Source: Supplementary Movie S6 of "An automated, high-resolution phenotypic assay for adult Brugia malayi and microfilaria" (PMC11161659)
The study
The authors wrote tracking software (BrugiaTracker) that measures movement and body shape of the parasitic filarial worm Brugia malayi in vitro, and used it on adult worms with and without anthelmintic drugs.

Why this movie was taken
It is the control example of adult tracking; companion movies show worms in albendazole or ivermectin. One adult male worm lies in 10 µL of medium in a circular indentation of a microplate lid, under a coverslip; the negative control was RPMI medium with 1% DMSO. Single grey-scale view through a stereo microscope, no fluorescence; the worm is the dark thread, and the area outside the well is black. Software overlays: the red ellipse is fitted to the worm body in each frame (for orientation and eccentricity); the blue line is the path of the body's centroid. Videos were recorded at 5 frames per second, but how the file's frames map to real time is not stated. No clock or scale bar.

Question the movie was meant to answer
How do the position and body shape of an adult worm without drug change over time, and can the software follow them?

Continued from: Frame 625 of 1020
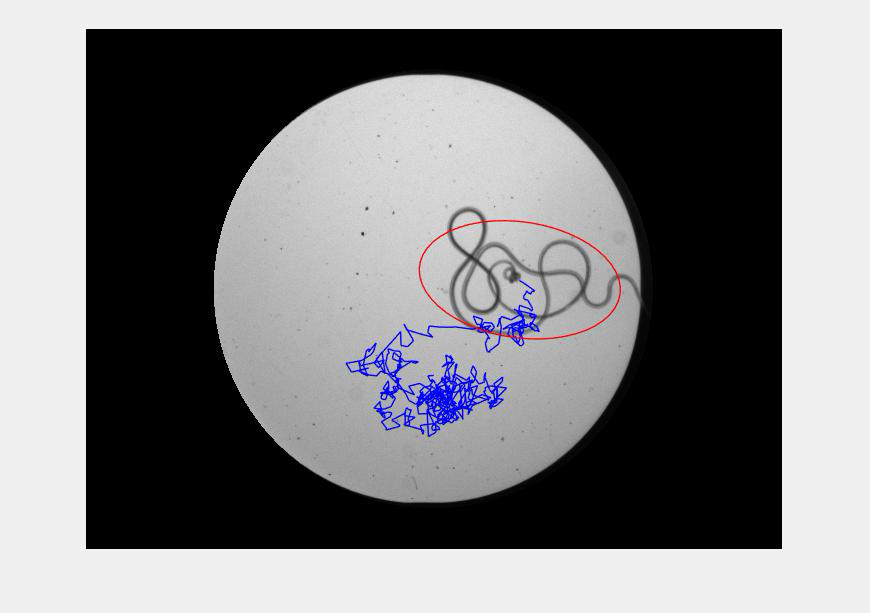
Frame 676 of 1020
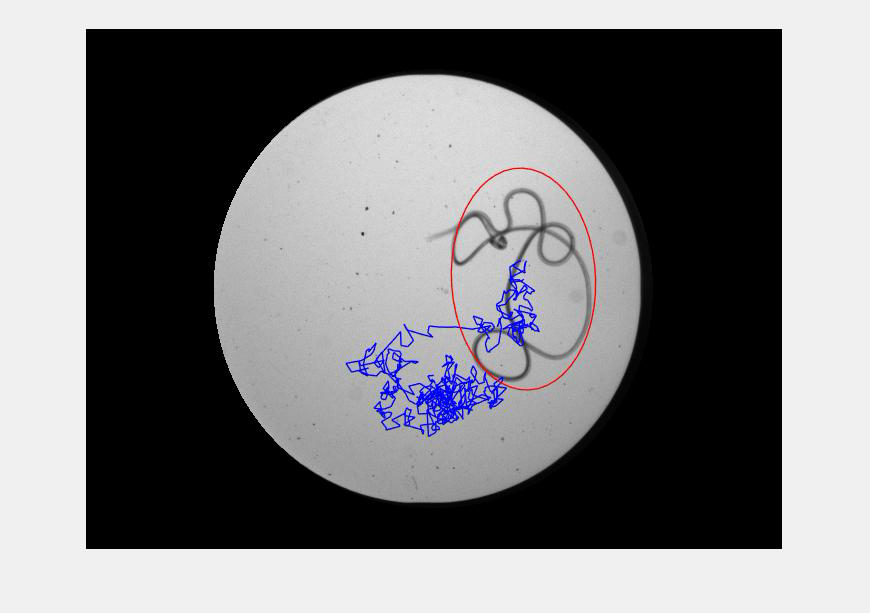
The worm pulls its front off the rim, gathers itself, then spreads out along a new axis without net travel. Its slender tip first straightens toward the rim and then hooks back there. The front is hauled inward as broad loops close into a compact tangle, and the slender end reappears on the opposite side, toward the old ground. From there it sweeps across in a single quick swing and stretches out as a shallow wave until the tip touches a new part of the rim, then swings back. Last, a long doubled stretch of body opens roughly parallel to the nearby rim, with a loop at one end and the tail knot and faint tip near the other. Long, gently curved stretches beside tight loops suggest locally balanced tone next to one-sided contraction. The tip's fading probably means it has left the focal plane.

The centroid falls back during gathering, then returns almost to where it began, so even the reach to the rim brought no travel. I called the earlier shift a second relocation, but this reversal suggests that much of it was redistributed body mass.

The tail knot is carried right across the body, still curled. Such wide reopening after compaction shows undiminished vigour.

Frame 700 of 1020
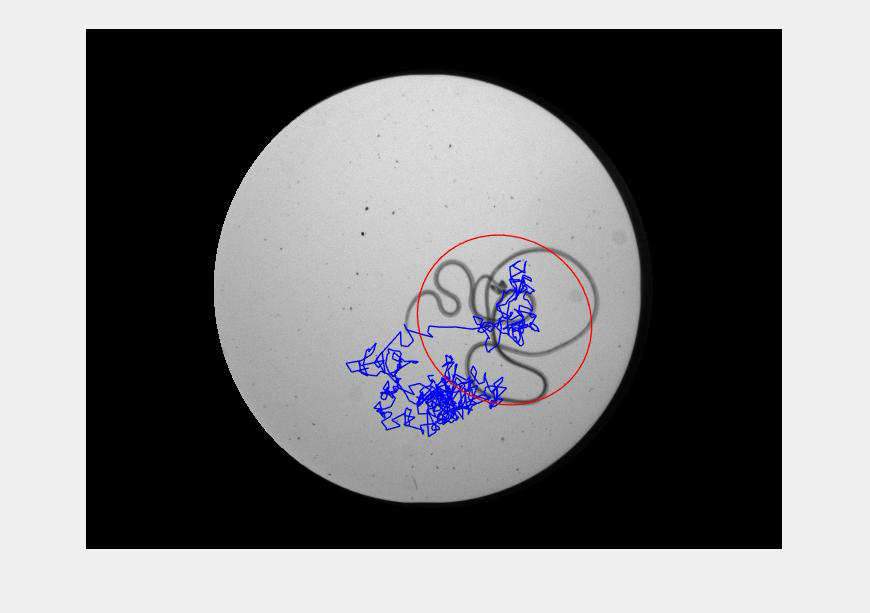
The worm goes through two rounds of gathering and opening, redirecting its front each time but gaining no new ground. It first folds into a compact tangle, then spreads a long arc of body around a broad loop. Meanwhile the slender front emerges beyond the tail, first as a tight S and then with a nearly straight tip. A second gathering follows, and the front reappears on the other side of the tail, toward the old ground, unfurling into a serpentine wave. Alternating bends there imply that the active side switches over short distances, while the wide arcs probably need only weak or balanced tone.

A tight double ring winds up behind the front during the widest opening and is gone by the next view, so strong one-sided contraction can evidently be released quickly.

The tail knot alternates between dense and jagged, still curled. The body's centre drifts back over its recent track, further supporting the view that the supposed second relocation was largely redistributed mass.

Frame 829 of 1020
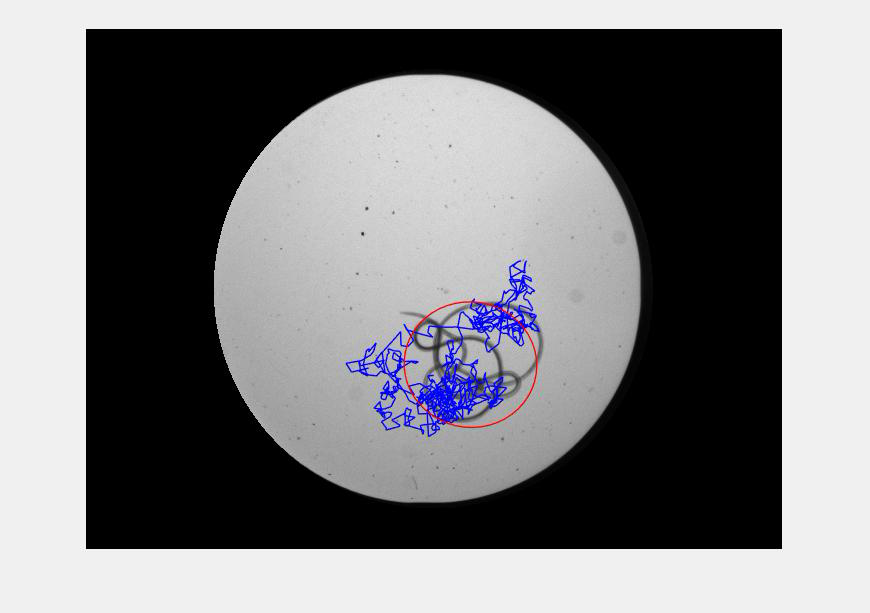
The worm drifts back toward its original ground late in this interval, after a long spell of reshaping in place, so its earlier relocation was not lasting. A loop of body reaches out over the old ground, is hauled in, reaches again, is hauled in, and reaches a third time. Only then does the rest of the body gather toward it, and the centroid track rejoins its first cluster. The whole tangle ends compact and displaced, so this is more than redistributed mass.

The same kind of reach thus gives different outcomes, probably depending on which stretches resist sliding while others contract. No view shows clear rim contact, so drag against fluid or the chamber surfaces may suffice.

A broad arc on the outer flank recurs throughout, consistent with sustained gentle one-sided tone. Small rings form and dissolve elsewhere, and the faint slender tip re-emerges, finally pointing to the opposite flank. The tail knot, briefly wrapped in a tight spiral, travels with the body still curled. Bending remains vigorous.

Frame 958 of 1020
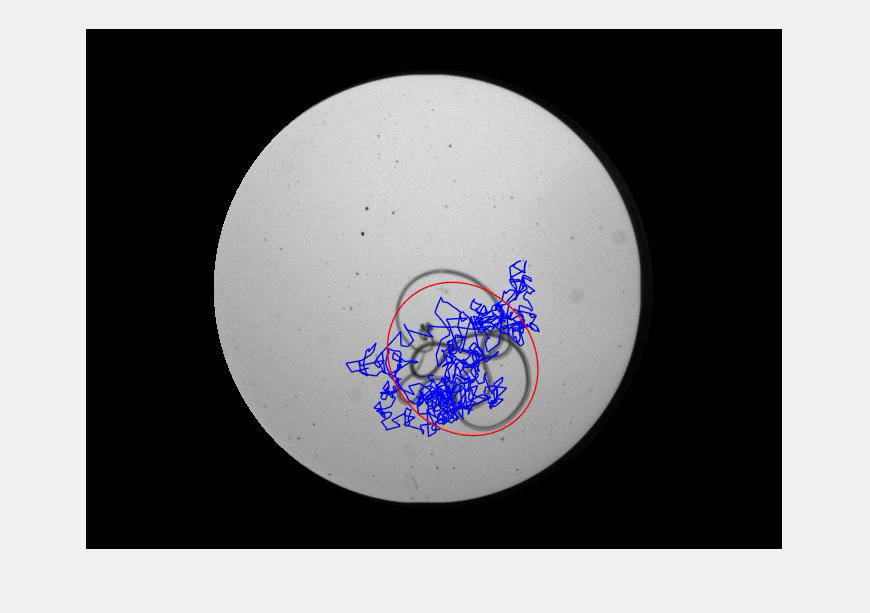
The worm again makes a large reach without lasting travel, this time toward the well's centre. It opens from its compact tangle into wide side loops, then regathers around a new axis. A small ring, then a longer loop, pushes centreward, and by the next view a broad arc of body encloses that ground. The centroid follows this shift, but the body then folds back the other way, leaving it near its starting place between the old and later clusters. Probably the stretches on the far side resisted sliding more than the extended arc, so contraction drew the arc back.

The slender front moves from one flank to the other, then curls inside the broad arc, its tapered tip gently curved while tighter bends form elsewhere, again suggesting local control of muscle tone. Just before the end it whips out the opposite way in a serpentine wave, reaches the rim with its tip turned along it, and is back in the tangle almost at once. The tail knot is carried from the far flank to the centreward side and stays there as the body falls back, still curled. That rim touch is single and brief, so most of this back-and-forth depends on fluid or chamber-surface drag. Repeated wide reopening shows no sign of fatigue.

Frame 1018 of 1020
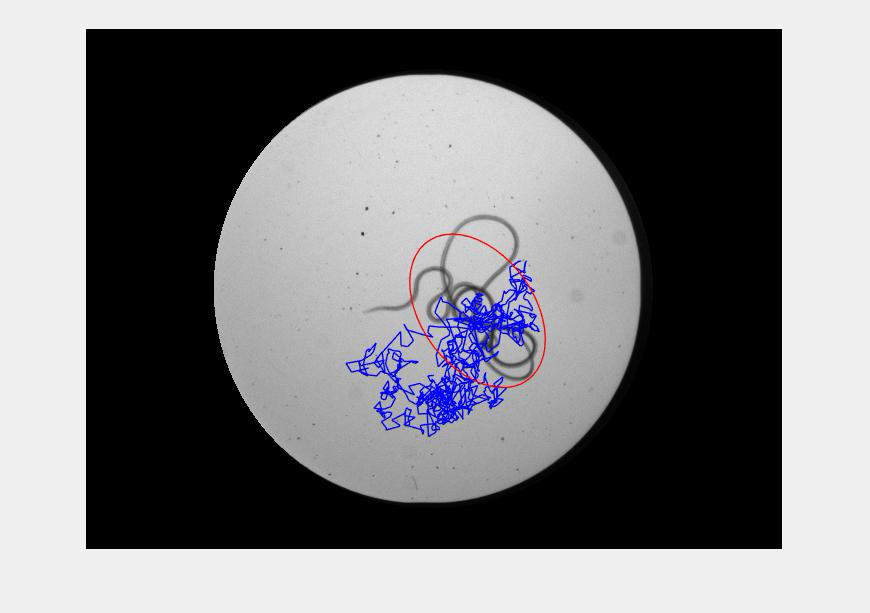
The worm ends the movie still searching widely, with its slender front reaching free of the tangle for most of this interval. After first lying among the loops, the front hooks out over one flank, extends toward the well's centre, and swings back as a long reach whose tip touches the rim. It then sweeps across to the opposite flank as a long, shallow wave. It next points centreward, almost straight, before returning to that far flank with tighter bends. Graded, rapidly alternating muscle activity on opposing sides could produce this range from straight to tightly bent. The tip extends well beyond the fitted ellipse, which therefore underreports exploration.

Meanwhile the rest of the body closes its broad rear loop and packs into coils, and a mid-body loop opens centreward. The centroid shifts modestly that way, ending beside its later cluster rather than its original one; part may be redistributed mass. The tail knot is carried along, still curled where the track leaves it visible.

Vigorous bending has thus persisted to the end, while travel remained intermittent and reversible: the drug-free baseline in this worm.

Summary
The worm moves by shortening longitudinal muscle on one side of a pressurised, elastic body. Bends of opposite sense in neighbouring stretches show that it controls its muscle locally; cholinergic excitation paired with GABA inhibition, known from *C. elegans* (PMC5780044), probably underlies this.

At frame 1 the worm already held loops, small coils and a wavy slender end, probably the head. Through about frame 388 it repeatedly gathered and reached, yet its centroid stayed largely within one cluster near the rim. By frame 508 it had shifted inward and reversed its tail and front. Around frame 523 its centroid took the longest step, to the opposite flank, as the rear was hauled in, and it moved on until the trailing rear loop had left the old ground (by about 553). It then bent mostly in place (frame 604), made a partly reversible excursion (625–676), and came back to the edge of its original cluster by frame 829. Frames 958–1018 show further reaching and folding, ending nearer the later cluster. The compact knot, probably the male tail, stayed curled wherever it could be seen. Vigour never visibly waned.

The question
The movie answers this partly. Without drug, body shape changes continually between compact tangles and wide openings, while position changes in intermittent, reversible episodes. Frames 1 and 229 show contrasting postures near the same ground; 508 and 676 show relocation; 829 shows the return to that ground's edge, and 1018 a drift away again.

The software follows the body's overall position and orientation throughout. It follows detailed posture less well: the ellipse leaves the slender tip outside in frames 1, 676 and 1018, and extends past the well in 229. Redistributed body mass also moves the centroid. One worm, an unstated time base and no drug comparison here prevent calibrated speeds or claims about drug effects.

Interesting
1. The tail knot stays curled while being carried across the well (frames 229, 508, 676). This could reflect resting anatomy, since a spirally curled tail is a known male character (PMC4544663), or sustained ventral muscle tone. I am fairly confident of the persistence, less so of its cause. In the companion ivermectin movie, a much stiller worm keeps a looser curl at one end, which would fit a structural curl tightened by muscle, but that is a different worm. Relaxing the muscle of one worm under higher magnification would test this: a curl that survives is structural.

2. The slender front bends more tightly and sweeps more widely than the rest of the body (frames 229, 1018). Its tightly bent stretch is at least as wide as the broad loops near the tail and tapers only near the tip, so a thinner, softer body does not explain the difference. A specialised search circuit, stronger local muscle or a softer body wall remain possible. The difference is fairly certain for the middle of the first half, where I measured it; the head identity is inferred. Tracking curvature along the midline, measuring stiffness and ablating anterior neurons, if feasible, would separate these.

3. Rear retraction accompanied the long step near frame 523 and the further shift by 553, but similar gathering often produced no travel. The worm may anchor one region by drag while drawing in another. It pressed the rim often before about frame 430 while staying put, and relocated with almost no rim contact, so the rim is not the main anchor. The drag idea remains tentative. Full-rate midline tracking, with medium viscosity or chamber depth varied, would test it.

